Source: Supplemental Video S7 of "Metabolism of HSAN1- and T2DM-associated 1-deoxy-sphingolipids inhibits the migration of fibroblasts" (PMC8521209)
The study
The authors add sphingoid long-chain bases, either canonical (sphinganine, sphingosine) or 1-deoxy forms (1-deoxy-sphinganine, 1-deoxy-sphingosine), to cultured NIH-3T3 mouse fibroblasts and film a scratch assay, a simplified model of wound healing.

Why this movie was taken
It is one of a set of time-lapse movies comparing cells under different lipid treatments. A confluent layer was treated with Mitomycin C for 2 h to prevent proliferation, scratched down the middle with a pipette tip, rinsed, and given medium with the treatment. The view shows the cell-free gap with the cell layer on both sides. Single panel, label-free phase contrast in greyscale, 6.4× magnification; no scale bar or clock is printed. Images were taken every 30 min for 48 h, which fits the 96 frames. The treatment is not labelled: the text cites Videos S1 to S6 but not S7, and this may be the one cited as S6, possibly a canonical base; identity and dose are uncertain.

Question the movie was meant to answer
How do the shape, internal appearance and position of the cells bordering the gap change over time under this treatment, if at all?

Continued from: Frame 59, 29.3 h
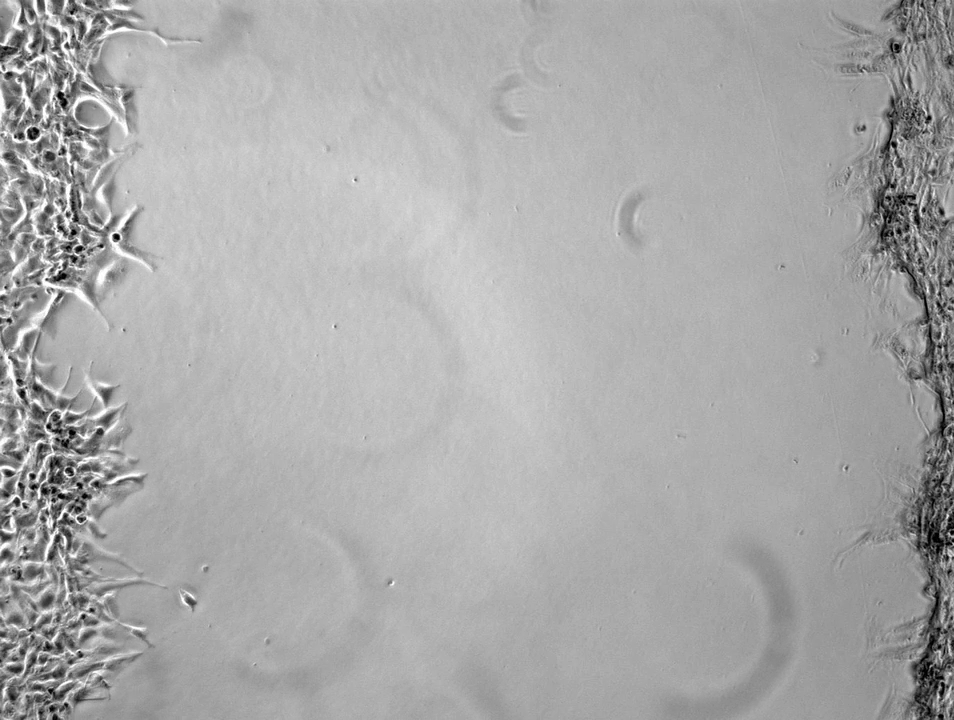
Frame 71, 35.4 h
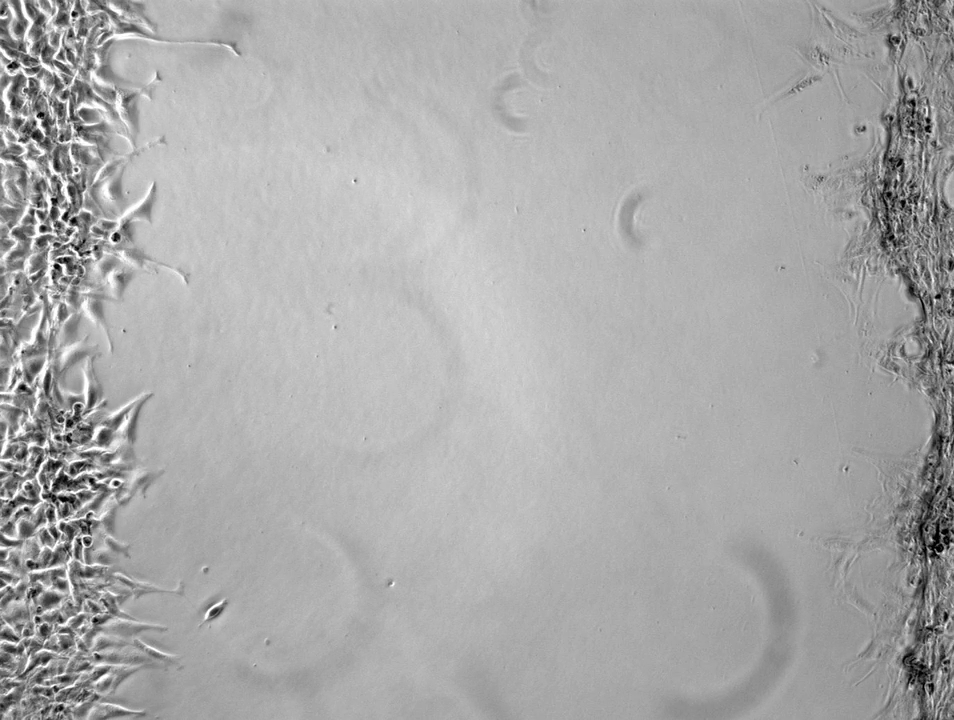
The fibroblasts are now converting protrusion into local advance, and the left sheet closes its deepest indentation first. Cells spread into the notch from behind and from its lower lip until the long taut bridge, still traceable as a thin strand with a dark spindle at its lower end, is embedded among flat neighbours on both sides by 35.4 h. Renewed spreading and cell-cell contact have probably shared out the load it carried.

Elsewhere on the left, tips still outrun bodies. The uppermost process lengthens mainly before 33 h, then almost stalls with a small spread tip. At the fringe, arms extend on either side of a dark round body that sits at the margin and stays put; this group is separate from the former star-shaped cell, which lies just below it and remains flat and spread. The lone traveller pauses until about 31 h, when it rounds up as the tip of an edge process comes close to it, then moves slowly outward and becomes a spindle, as expected of regained adhesion and polarity.

On the upper right, elongated, low-contrast cells reach well beyond the ridge, one apparently almost free of it, while new thin lamellae spread lower down. Migration capacity has clearly returned on both sides, but most of the wound remains open.

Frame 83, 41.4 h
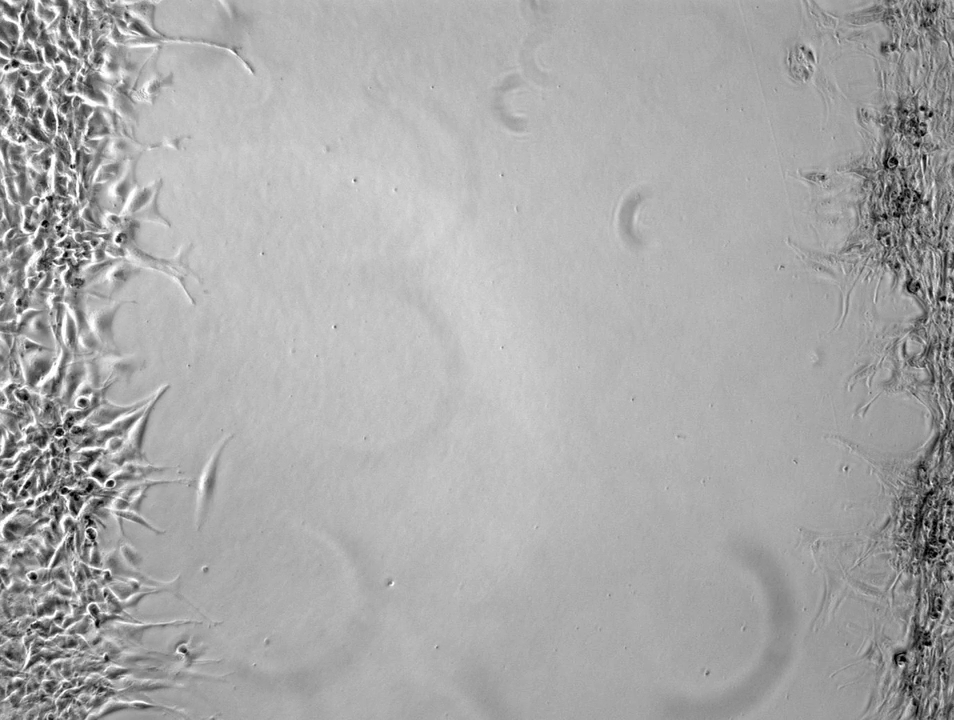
The left sheet now releases a second fibroblast, and this one shows a complete migration step. A process beside the former clump lengthens until about 39 h and spreads at its tip. By 40.4 h the cell's bulk sits there on a thin tail, and by 41.4 h it is a free spindle. Probably front adhesions held while myosin pulled the body forward and rear contacts gave way. It then lies parallel to the wound edge, so outward polarity is not fixed.

The first traveller instead turns back after about 36 h, rounds up and settles among the lower processes, one of which seems to meet it. Contact or traction may have redirected it.

On the upper right, the nearly free elongated cell pulls in within a single half hour, by 38.9 h, onto the flatter cell it had been touching; the two together form a compact, mottled body. The speed fits release of its front adhesions and elastic or contractile recoil; blebbing is possible and death is unproven. Elsewhere thin lamellae extend farther from the loosening ridge, while the gap remains mostly open.

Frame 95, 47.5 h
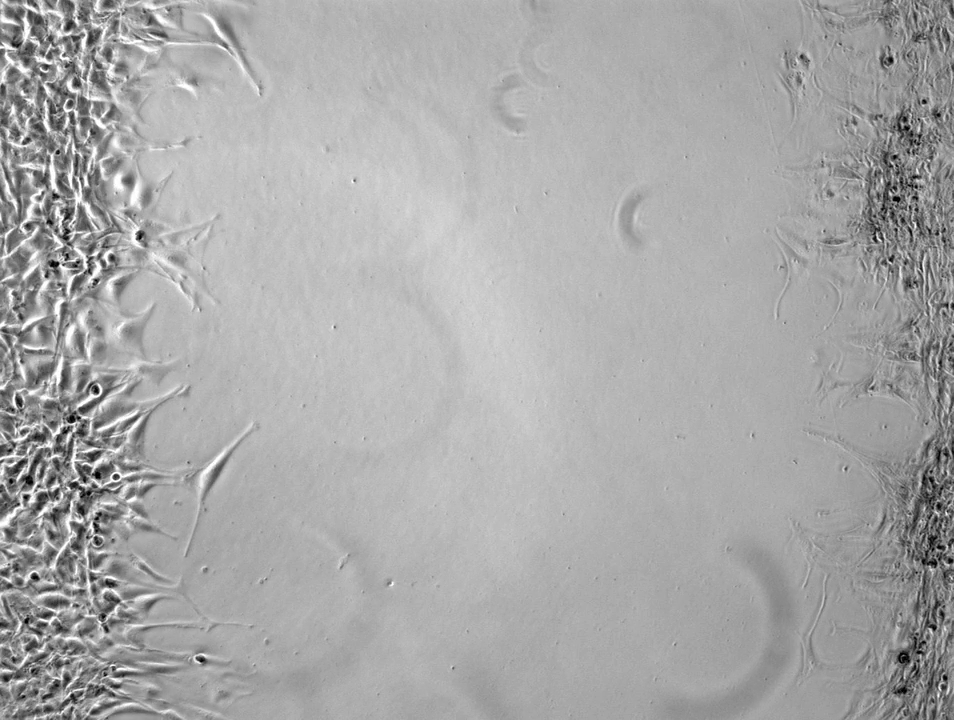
The fibroblasts end the movie able to crawl but still poorly able to move as a sheet. The second traveller lengthens and turns from lying along the edge to reaching outward. Thin processes from the left sheet, in line with its former tail, grow after it and meet its flank between about 44 and 45.5 h, giving it three anchored ends. Competing adhesions and contact probably explain why it stretches more than it travels.

The uppermost process changes little itself; a second cell curves down into view beside it, touches its bend by about 44 h and, by 46.5 h, lies with its thick body along the outer part of that process. It may be using the process as a guide. Just below, a mottled cell that had sat at the margin extends and then shifts its body outward after about 45.5 h, so some bodies do follow their tips. At the fringe, overlapping processes fan out and the dark body at their base shifts outward, so it is no longer stationary.

On the upper right, the mottled body loosens and thin extensions appear around it, favouring retraction and respreading over death, though an underlying cell could contribute. Thin lamellae advance elsewhere on this side while the dense ridge stays behind.

Early rounding was therefore largely reversible, yet most of the gap remains open at 47.5 h. Without a labelled control or identified lipid, the delay cannot be assigned to treatment.

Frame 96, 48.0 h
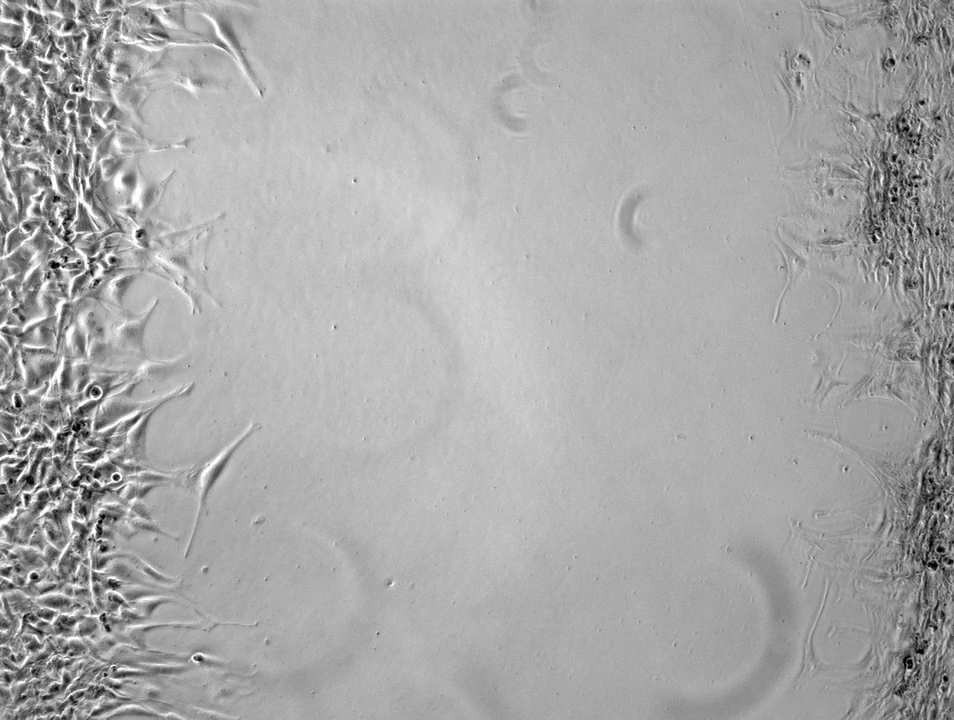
The fibroblasts hold their positions over this last half hour, and neither sheet gains measurable ground. The three-armed cell on the left keeps both free tips and its contact with the neighbour in almost the same places. That supports the earlier idea that its adhesions pull against one another: a cell anchored at three ends can stay stretched under tension without a net direction. The uppermost process, the smooth arcs between left-hand tips and the thin lamellae on the right also persist, so the cells are still attached and spread at the end, with no renewed rounding at the edges.

Half an hour is short for these slow cells, so the stillness need not mean that migration has stopped. Over the whole movie, adhesion and protrusion recovered on both sides, but coordinated advance stayed weak and the wound remains open. Mitomycin C, scrape damage and the lipid could each contribute; this movie alone cannot separate them.

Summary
A scratch frees fibroblasts on one side. To fill the gap they must polarise, push out actin-driven protrusions, anchor them and pull their bodies forward, because Mitomycin C should block division.

Here, damage came first. From 0.5 to 3 h both sheets recoiled and the left one tore, probably because contraction exceeded anchorage. From about 4.5 to 10 h many cells at both edges, then inside the left sheet, lost their spread shape and rounded up, and a strand across the left notch snapped at about 8 h. By 13.6 h some left-sheet cells were respreading, although openings remained. Left edge cells made lasting protrusions from about 13 to 15 h, and the right followed from about 18 h.

True displacement came late and in few cells: a flat cell stood clear of the right ridge by 20.7 h but stayed near it, one traveller left the left sheet around 24 h and a second around 40 h, while spreading filled the notch by 35.4 h. The gap was about 5% wider than at the start by 13.6 h and only about 6 to 10% narrower at the end, so most of the wound stayed open.

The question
The movie answers partly. Shape changed in a clear sequence: packed at 0.0 h, separating into narrow cells at 4.5 h, many rounded by 9.6 h and still at 13.6 h, then spread, pointed or spindle-shaped at 35.4 and 48.0 h. Position changed modestly: both edges first retreated, the left until about 14 h and the right until about 18 h, then both advanced mainly by protrusions, the left farther than the right.

Internal appearance is the weakest part. Dark, compact bodies persist in both sheets, and two right-hand cells together formed a mottled body around 38.9 h. I cannot identify vacuoles or other organelles at this magnification.

Companion films help with cause. S5 shows the same early holes, rounding and later respreading, and its gap also widened by 9.6 h; in S1 the cells stayed spread and the gap was about 40% narrower by 35 h, and in S2 to S4 it had narrowed slightly by 9.6 h. The early collapse is therefore not inevitable after scraping and probably reflects something S5 and S7 share, but their treatments are not labelled, so no lipid can be named.

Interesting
1. Rounding was largely reversible at the population level. Cells may have lost adhesion or actin organisation temporarily, perhaps until the lipid was metabolised or scrape stress passed. I am fairly sure of the recovery, which S5 repeats, and unsure of the cause. Tests: vehicle-treated scratches, live actin and death markers, and lipid measurements over time.

2. The two sheets recovered out of step in the same medium. The left tore more but protruded several hours earlier and advanced farther, while the right kept a dense ridge. Local damage or tension may set the timing. The difference is clear, though only one field is shown and phase contrast differs between sides. Tests: replicate wounds, tension release by laser cutting, and removable barriers instead of scraping.

3. Protrusion outran body movement. Arms stayed extended for hours, and the three-armed cell at 48.0 h gained little ground, suggesting rear adhesion, cell-cell contacts or weak contraction limits travel. I am moderately confident. Tests: paxillin and myosin imaging, traction force microscopy, and tracking of sparse cells with and without each lipid.

